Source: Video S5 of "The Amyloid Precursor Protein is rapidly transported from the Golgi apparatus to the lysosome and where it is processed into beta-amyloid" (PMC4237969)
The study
The authors tag APP on its C-terminal cytoplasmic tail with photoactivatable GFP (paGFP), switch it on with a 405 nm laser inside the Golgi apparatus of single living cells, and follow the green signal relative to compartment markers.

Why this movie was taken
It examines a shortened APP (last 112 amino acids) carrying the Swedish double mutation, next to the β-secretase site, with no drug treatment. A transiently transfected SN56 cell (cholinergic cell line) is filmed by confocal microscopy. Blue: GalT-CFP, Golgi. Red: LAMP1-mRFP, lysosomes. Green: photoactivated APP-paGFP (the on-screen label reads βAPP-paGFP; the caption says βAPPsw-paGFP). Single panel; the opening frame marks the photoactivation sites with circles. Photoactivation alternates with imaging for 15 min, then a chase without irradiation; about one image every 30 s. On-screen text shows whether photoactivation is on; the last clock reads about 1 h 3 min. Scale bar 5 µm.

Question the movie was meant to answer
Where in the cell does the green signal appear during and after photoactivation in the Golgi, and how does it change over time?

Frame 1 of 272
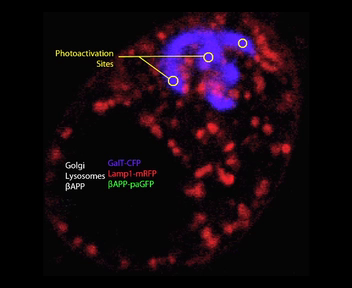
This SN56 cell makes APP, a single-pass membrane protein that leaves the ER, passes through the Golgi and is sorted at its trans side. From there, other work shows carriers taking it to the plasma membrane, with later endocytosis, or more directly to endosomes and lysosomes. β-secretase and then γ-secretase can cut it along the way to release Aβ, and the Swedish mutation favours the β cut. The tag is on the cytoplasmic tail, so it reports the intact construct and its C-terminal fragments, including any tail freed by γ-secretase, but not Aβ itself. Lighting paGFP only in the Golgi makes a pulse-chase of whatever leaves there.

The cell is at its dark baseline: APP-paGFP gives no evident signal, although unactivated protein is presumably present. GalT-CFP outlines a compact, folded Golgi ribbon beside the large unlabelled region that is probably the nucleus, and the three photoactivation sites lie on its arms. LAMP1-mRFP marks separate lysosomes through the cytoplasm and around the nucleus. Some sit in the Golgi's folds, where the markers partly overlap; this could be tightly apposed lysosomes or newly made LAMP1 in transit, so early APP signal there will be hard to assign. Weak LAMP1 near the cell edge probably reflects a small surface or peripheral pool.

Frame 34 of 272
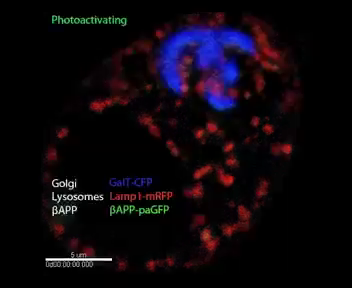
The cell has not visibly moved its cargo yet. The movie clock reads zero as photoactivation begins, so this is effectively still the starting state. APP-paGFP gives no clear signal along the GalT-CFP ribbon, meaning any activated pool there is still too small to see. The Golgi keeps its folded shape and the lysosomes their arrangement, including those nestled between its arms.

A few LAMP1-positive lysosomes, notably a cluster far from the Golgi near the cell's lower edge, carry a faint trace of signal in the APP-paGFP channel. At time zero this is unlikely to be cargo delivered from the Golgi. Lysosomal autofluorescence, a little paGFP activated beforehand, or channel bleed-through are likelier, so only a rise above this level should count as arrival. The weak LAMP1 haze near the cell edge is fainter in this rendering, so my suggestion of a surface pool remains tentative.

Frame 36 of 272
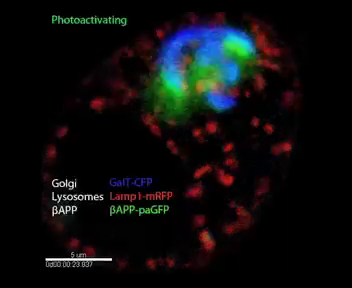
The Golgi now holds a visible pool of APP. Within about 24 s the 405 nm light has converted paGFP on protein already there, so this jump reflects switching-on rather than synthesis or delivery. APP-paGFP is strongest on the end of one outer arm, on the opposite arm and in the central fold, roughly where the sites were marked. A weaker signal tints much of the GalT-CFP ribbon between them, probably because APP diffuses along connected cisternae, though stray activating light could contribute. The separate-looking lower lobe has gained little, consistent with poorer connection or simply less light.

A diffuse haze also extends beyond the GalT-positive membrane, especially between the outer arm and the nuclear region. It is probably APP in nearby ER or small carriers caught in the beam, with out-of-focus light or freed tails also possible.

LAMP1 structures in the central fold now overlap APP, but they lie within or beside the irradiated area, so this does not yet show delivery. Distant lysosomes show no clear rise.

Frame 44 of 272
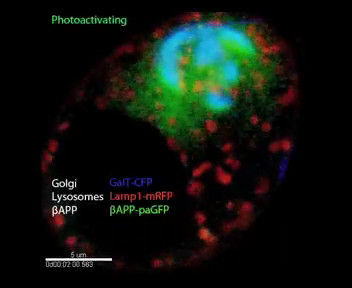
APP is spreading through the Golgi and into the surrounding cytoplasm. Over about 1.6 min, APP-paGFP evens out along the GalT-CFP ribbon: the weakly labelled outer arm fills first, and even the lagging lower lobe gains signal. That lobe is therefore reachable by exchange, probably through slow or narrow membrane links, though repeated stray activation could add to it.

The haze has advanced roughly 2 µm into the cytoplasm below the Golgi, fading with distance and stopping sharply at the presumed nucleus. In other cells expressing APP-GFP, diffuse signal has been attributed to the freed, soluble tail [PMC3869756]. Such a tail should cross the cell within seconds and could enter the nucleus, so this slow spread better fits membrane-bound APP diffusing in ER caught by the beam. Small, unresolved carriers may contribute.

Lysosomes inside the haze mostly remain distinctly LAMP1-positive without matching APP hot spots, and distant ones show no clear rise, so delivery is not yet established. A GalT patch has appeared at the cell's edge without evident APP; its identity is unclear.

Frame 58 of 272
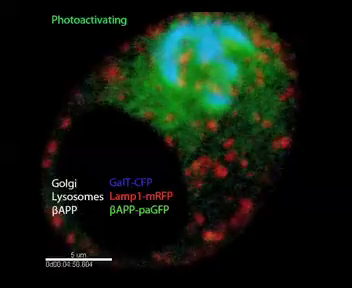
APP keeps spreading outward while photoactivation refreshes the Golgi pool. Over about 3 min the APP-paGFP haze extends along the top of the presumed nucleus and across to the far cell edge, thinning among the lower lysosomes. Its gradual, graded advance over several micrometres fits membrane protein diffusing through ER, and the still-dark nucleus argues against a large pool of freed soluble tail. There is no clear nuclear-envelope rim, however, so ER remains an inference, and small carriers could contribute unseen at this sampling rate. The GalT-CFP ribbon keeps its shape and APP content, suggesting new activation roughly offsets loss.

Lysosomes shift and regroup, but none clearly gains APP. Their signal above the surrounding haze stays within the trace they carried before activation. One bright body in the cluster beside the nucleus looks slightly mixed, but no more than channel bleed-through would give, and the lower cluster that carried signal at baseline is no brighter in APP-paGFP than at the start. The GalT patch at the edge faded without gaining APP, so it was probably not part of the connected Golgi.

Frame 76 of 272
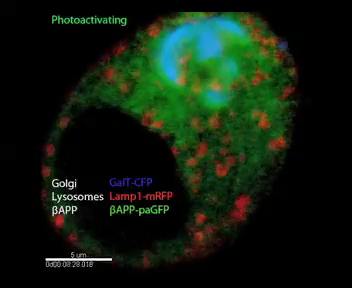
APP now reaches almost the whole cytoplasm in this plane. Over about 3.5 min, the APP-paGFP haze fills in among the lower lysosomes and along the thin cytoplasm around the far side of the nucleus, still graded from the Golgi. The advance remains gradual and the nucleus stays dark, so membrane-bound APP spreading through ER still fits best, with unresolved carriers possible and little sign of a large free-tail pool.

The Golgi stays strongly APP-positive under continued activation, but the GalT-CFP link toward the lower lobe thins, through remodelling or movement out of focus.

Lysosomes do not fill as the haze passes them. Several in the mid-cytoplasm look more mixed, but the haze around them has risen at least as much, so their contrast against it falls. The slightly mixed cluster beside the nucleus disperses, and the large pair near the lower edge remains mainly LAMP1-positive. Any delivery is therefore small, or its tag is lost quickly. A GalT patch is again at the cell's edge without clear APP, its identity still unknown.

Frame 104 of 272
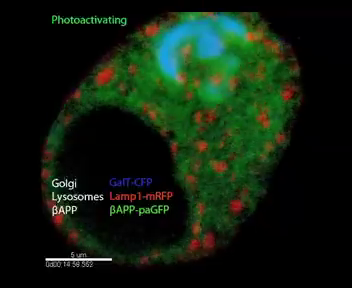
APP is approaching an even distribution through the cytoplasm as the 15 min of photoactivation ends. Over about 6.5 min the APP-paGFP haze strengthens in the far cytoplasm and the thin rim around the nucleus, while the region bordering the Golgi gains little, so the gradient flattens; the farthest cytoplasm still holds only about three-fifths of the signal near the Golgi. This is what a mobile membrane pool mixing through a continuous network such as ER would do. The nucleus stays dark, still arguing against much freed tail.

The GalT-CFP ribbon remains APP-rich, but the lower lobe loses GalT signal while keeping APP, probably by remodelling or leaving focus.

Lysosomes show no progressive filling: on average they are no brighter in APP-paGFP than the haze around them. A large LAMP1 body appears early near the cell edge beside the nucleus, by clustering, fusion or entry into the plane, and persists without matching APP. Any lysosomal delivery is small, or APP signal is lost there quickly; only a chase without new activation can show whether it accumulates.

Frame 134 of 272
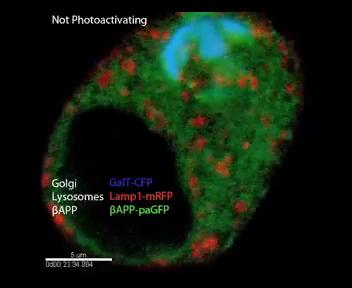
With activation stopped, the cell is now chasing a fixed pool of APP, and that pool is redistributing rather than draining from the Golgi. Over about 8.5 min the APP-paGFP haze declines next to the Golgi and rises far from it, including the cytoplasm beyond the lower lysosomes, so the gradient nearly disappears. This evening-out without new activation fits a long-lived, mobile membrane pool, probably ER. The nucleus changes outline but stays dark.

The main Golgi arms keep their APP in proportion to GalT-CFP, so no net export from them is visible. The lower lobe flattens and dims in APP-paGFP, most clearly near the end, but GalT fades there too, so remodelling or drift out of focus may explain it. An APP-rich patch still borders the arm farther from the nucleus.

Lysosomes keep moving, and those at the lower edge gather into a larger cluster, yet most remain LAMP1-positive without APP enrichment. A small mixed spot beside the tip of the arm nearer the nucleus, visible for the last few minutes, may be an APP-carrying endosome or lysosome, but superposition is possible. Bulk lysosomal accumulation is still not seen; low delivery or rapid loss of the tagged tail both remain possible.

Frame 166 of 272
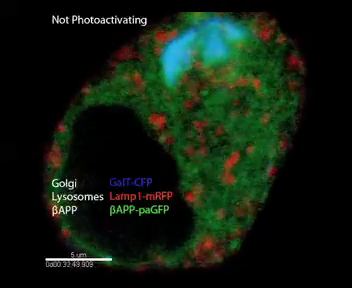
The Golgi is holding its APP during the chase, while the cytoplasmic pool reaches an even distribution. By about 33 min the APP-paGFP haze differs by less than a tenth between the Golgi border and cytoplasm 9 µm away. The main arms broaden but keep the same APP relative to GalT-CFP. The lower lobe loses its remaining GalT and APP together, which favours remodelling or drift out of focus over selective APP export, and the APP-rich patch under the arm farther from the nucleus fades into the haze. The even haze and dark nucleus still fit membrane-bound APP, probably in ER.

Lysosomes keep rearranging: two mid-cytoplasmic bodies line up into a lasting elongated structure, by contact or fusion, and the lower-edge cluster loosens. The mixed spot near the arm tip disappears within a few minutes, and another lysosome looks mixed only briefly. Weak LAMP1–APP overlap below the central fold could be endosomal or trans-Golgi traffic, or superposition. Sustained lysosomal accumulation is still not evident.

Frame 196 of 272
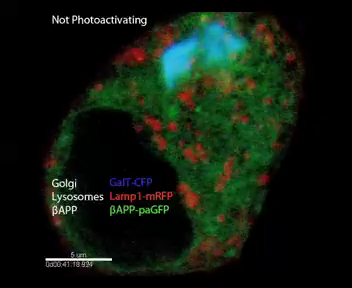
The Golgi still retains APP more than 20 min into the chase, so its export is slow or balanced by return from the cytoplasmic pool. Over about 8.5 min APP-paGFP stays in constant proportion to GalT-CFP in both main arms, while the ribbon becomes more angular and its GalT thins between the arm nearer the nucleus and the central fold. The haze stays even and dims only slightly, and the nucleus remains dark.

A compact APP-rich, LAMP1-poor spot appears just below the tip of the arm nearer the nucleus at about 39 min, from one image to the next, and persists there to the end with small shifts. It could be a post-Golgi carrier or early endosome, but its departure from the Golgi was not captured; fainter APP specks nearby fade and reappear.

Lysosomes keep rearranging: the elongated mid-cytoplasmic structure persists, favouring stable contact or fusion, while the lower-edge cluster brightens and then disperses. Most remain without APP enrichment. The diffuse LAMP1–APP overlap below the central fold recurs throughout, making pure chance superposition less likely there, but it suggests a mixed endosomal or trans-Golgi region rather than filling lysosomes.

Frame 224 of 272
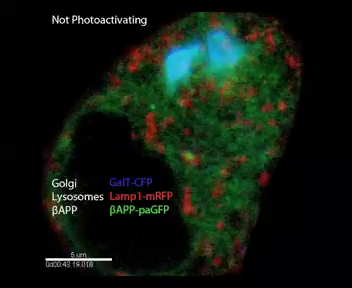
An APP-rich carrier probably travels from beside the Golgi to a lysosome, the best single candidate yet for APP meeting the endolysosomal system. The spot below the arm tip fades and reappears, and is last clear at its place at about 44.2 min. Over the next three images a faint patch, then a distinct spot, lie progressively farther along a nearly straight path, and at about 45.9 min a bright compact spot sits on the edge of a LAMP1 body in the mid-cytoplasm, 3.4 µm away. The patch is weak and images are about 34 s apart, so separate spots appearing in turn cannot be excluded. The compartment then stays on the lysosome for at least 3 min, with mixed signal where they meet but no loss of APP-paGFP, as expected for docking or close apposition more than full merging.

Both Golgi arms keep APP with GalT-CFP as the link between them thins further. The haze dims by about a tenth while LAMP1 stays nearly as bright, so the cytoplasmic pool has begun a slow decline. The nucleus stays dark.

Lysosomes mostly regroup without gaining APP. A column forms beside the nucleus, while the elongated mid-cytoplasmic structure and the large edge body separate into smaller pieces, which favours reversible clustering over fusion.

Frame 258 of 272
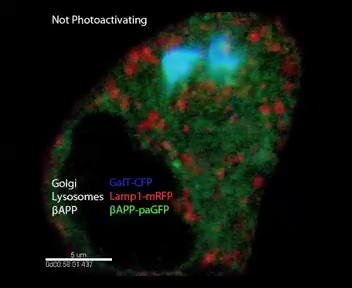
The APP-rich compartment that met a lysosome comes away without emptying into it. It can be followed in every image, about 34 s apart, with its APP-paGFP brightness little changed. Its overlap with LAMP1 is greatest at about 51 min, weakens from about 54 min and is largely gone by 55.5 min, when the compact APP-rich, LAMP1-poor spot lies about 1 µm away, closer to the nucleus, with the LAMP1 body still beside it. Contact therefore lasted roughly 9 min in all, and reversible docking or simple apposition fits better than complete fusion; a brief exchange of some content would not be resolved.

Both Golgi arms keep APP with GalT-CFP while they reshape, the one nearer the nucleus into a broader wedge. An APP-rich fringe brightens under the opposite arm for a few minutes, then fades without a visible departing carrier, so export is unproven.

The haze dims by nearly another tenth while the Golgi arms do not, so the cytoplasmic pool is slowly lost or returned to the Golgi. The nucleus stays dark. The lysosome column beside the nucleus regroups into a rounder cluster, and most lysosomes still lack APP enrichment, so delivery remains minor or quickly lost nearly an hour after activation began.

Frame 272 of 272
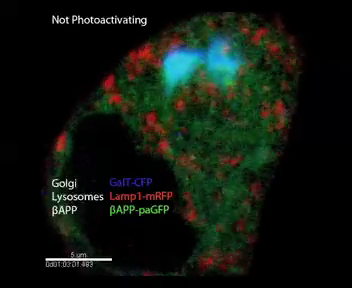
The APP-rich compartment beside the nucleus meets a LAMP1 body again, and this time loses its distinct signal. Still traceable image by image, it moves just under 1 µm along the nuclear edge toward the Golgi over about 2.3 min and overlaps LAMP1 at about 1 h 1 min. In the next image, about half a minute later, its contrast has roughly halved, and only a faint APP trace remains with LAMP1. Fusion is possible, with the tag spreading into a larger membrane. Acid quenching would need one more step, because the tag faces the cytosol and must first be sorted into internal vesicles. Movement out of the plane would look the same.

Both Golgi arms keep APP with GalT-CFP, and a faint GalT link between them returns, suggesting that its earlier thinning was reversible. A small APP-rich, weakly LAMP1-positive spot stays under the opposite arm.

The nucleus stays dark. About 48 min into the chase, visible APP is mainly in the Golgi and a widespread, probably ER-based pool that is now about a third dimmer than when activation ended. The Golgi arms have not dimmed with it, so uniform bleaching alone is unlikely; turnover or return to the Golgi could contribute. Most lysosomes still lack enrichment. Without a degradation block, low delivery cannot be distinguished from rapid lysosomal loss.

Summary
APP passes through the Golgi to be sorted toward the surface, endosomes or lysosomes. Switching on tail-tagged, shortened APP there follows that pool, including tailed cleavage fragments. Within 24 s APP-paGFP appeared at the irradiated sites, and by 2 min it had evened out along the GalT-CFP ribbon. A haze spread outward, crossed most of the cytoplasm by about 8.5 min, was still graded at 15 min and became even by about 33 min, leaving the nucleus dark. This best fits membrane-bound APP diffusing through ER that the beam also activated, though no ER marker was present.

During the chase, the Golgi's lower lobe lost GalT and APP together, but both main arms kept the same APP relative to GalT to 63 min. The cytoplasmic haze fell by about a third between 15 and 63 min. LAMP1 stayed nearly as bright, so focus loss is unlikely, and uniform bleaching should also have dimmed the Golgi unless it was refilled; turnover or return to the Golgi is plausible. LAMP1 lysosomes moved, clustered and separated, mostly without gaining APP. One APP-rich compartment met LAMP1 bodies from about 46 min.

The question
APP signal appears first in the Golgi (frames 36–44), then throughout the cytoplasm during activation (44–104). In the chase it stays in the Golgi arms and a slowly fading diffuse pool (196, 272). Lysosomes as a group never exceed the haze around them by more than their baseline trace; the clearest exception is one docked compartment (212–266), and the signal in the lower cluster predates activation (34). In the paper's companion movies of the same mutant, cells given chloroquine or a γ-secretase inhibitor show LAMP1 bodies clearly enriched in APP, so this cell may deliver APP that lysosomes then clear. That is one cell per condition, so it is a hint rather than proof.

The movie answers partly. The distribution over time is clear, with no sustained lysosomal accumulation. Identity and route are not: ER and surface lack markers, only one probable carrier was followed, and without a degradation block in this cell, little delivery and rapid loss look alike. One cell cannot establish an effect of the mutation.

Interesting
First, the haze spreads over minutes and spares the nucleus. It reached half its 15-min level at about 2 min in cytoplasm 1–2 µm from the Golgi, but only at about 7 min 6–7 µm away. A free tail, blamed for diffuse signal in other APP-GFP cells [PMC3869756], should cross in seconds. A companion mutant cell with microtubules and actin disrupted still formed a fainter haze, which favours diffusion over motor-driven carriers. I am fairly confident the haze is not mainly soluble, less so that it is ER. An ER marker, FRAP and activation away from the Golgi would test this.

Second, the Golgi's lower lobe filled late, and the link between the main arms thinned and faintly returned. The ribbon may contain narrow, reversible connections that limit APP exchange. My confidence is moderate for slow exchange and low for reversible linkage, since focus drift could mimic it. GalT photobleaching and fast z-stacks would test both.

Third, an APP-rich spot beside the Golgi probably moved 3.4 µm to a lysosome in under 2 min, stayed in contact for roughly 9 min, separated with its signal intact, then met LAMP1 again and lost most of it at about 62 min. From 46 min it was seen in every image, so one compartment docking reversibly is likely; its Golgi origin is less certain, and final fusion is a guess. Faster volumetric imaging with Rab5 and Rab7 markers, lysosomal inhibition and an acid-resistant photoactivatable tag could decide.

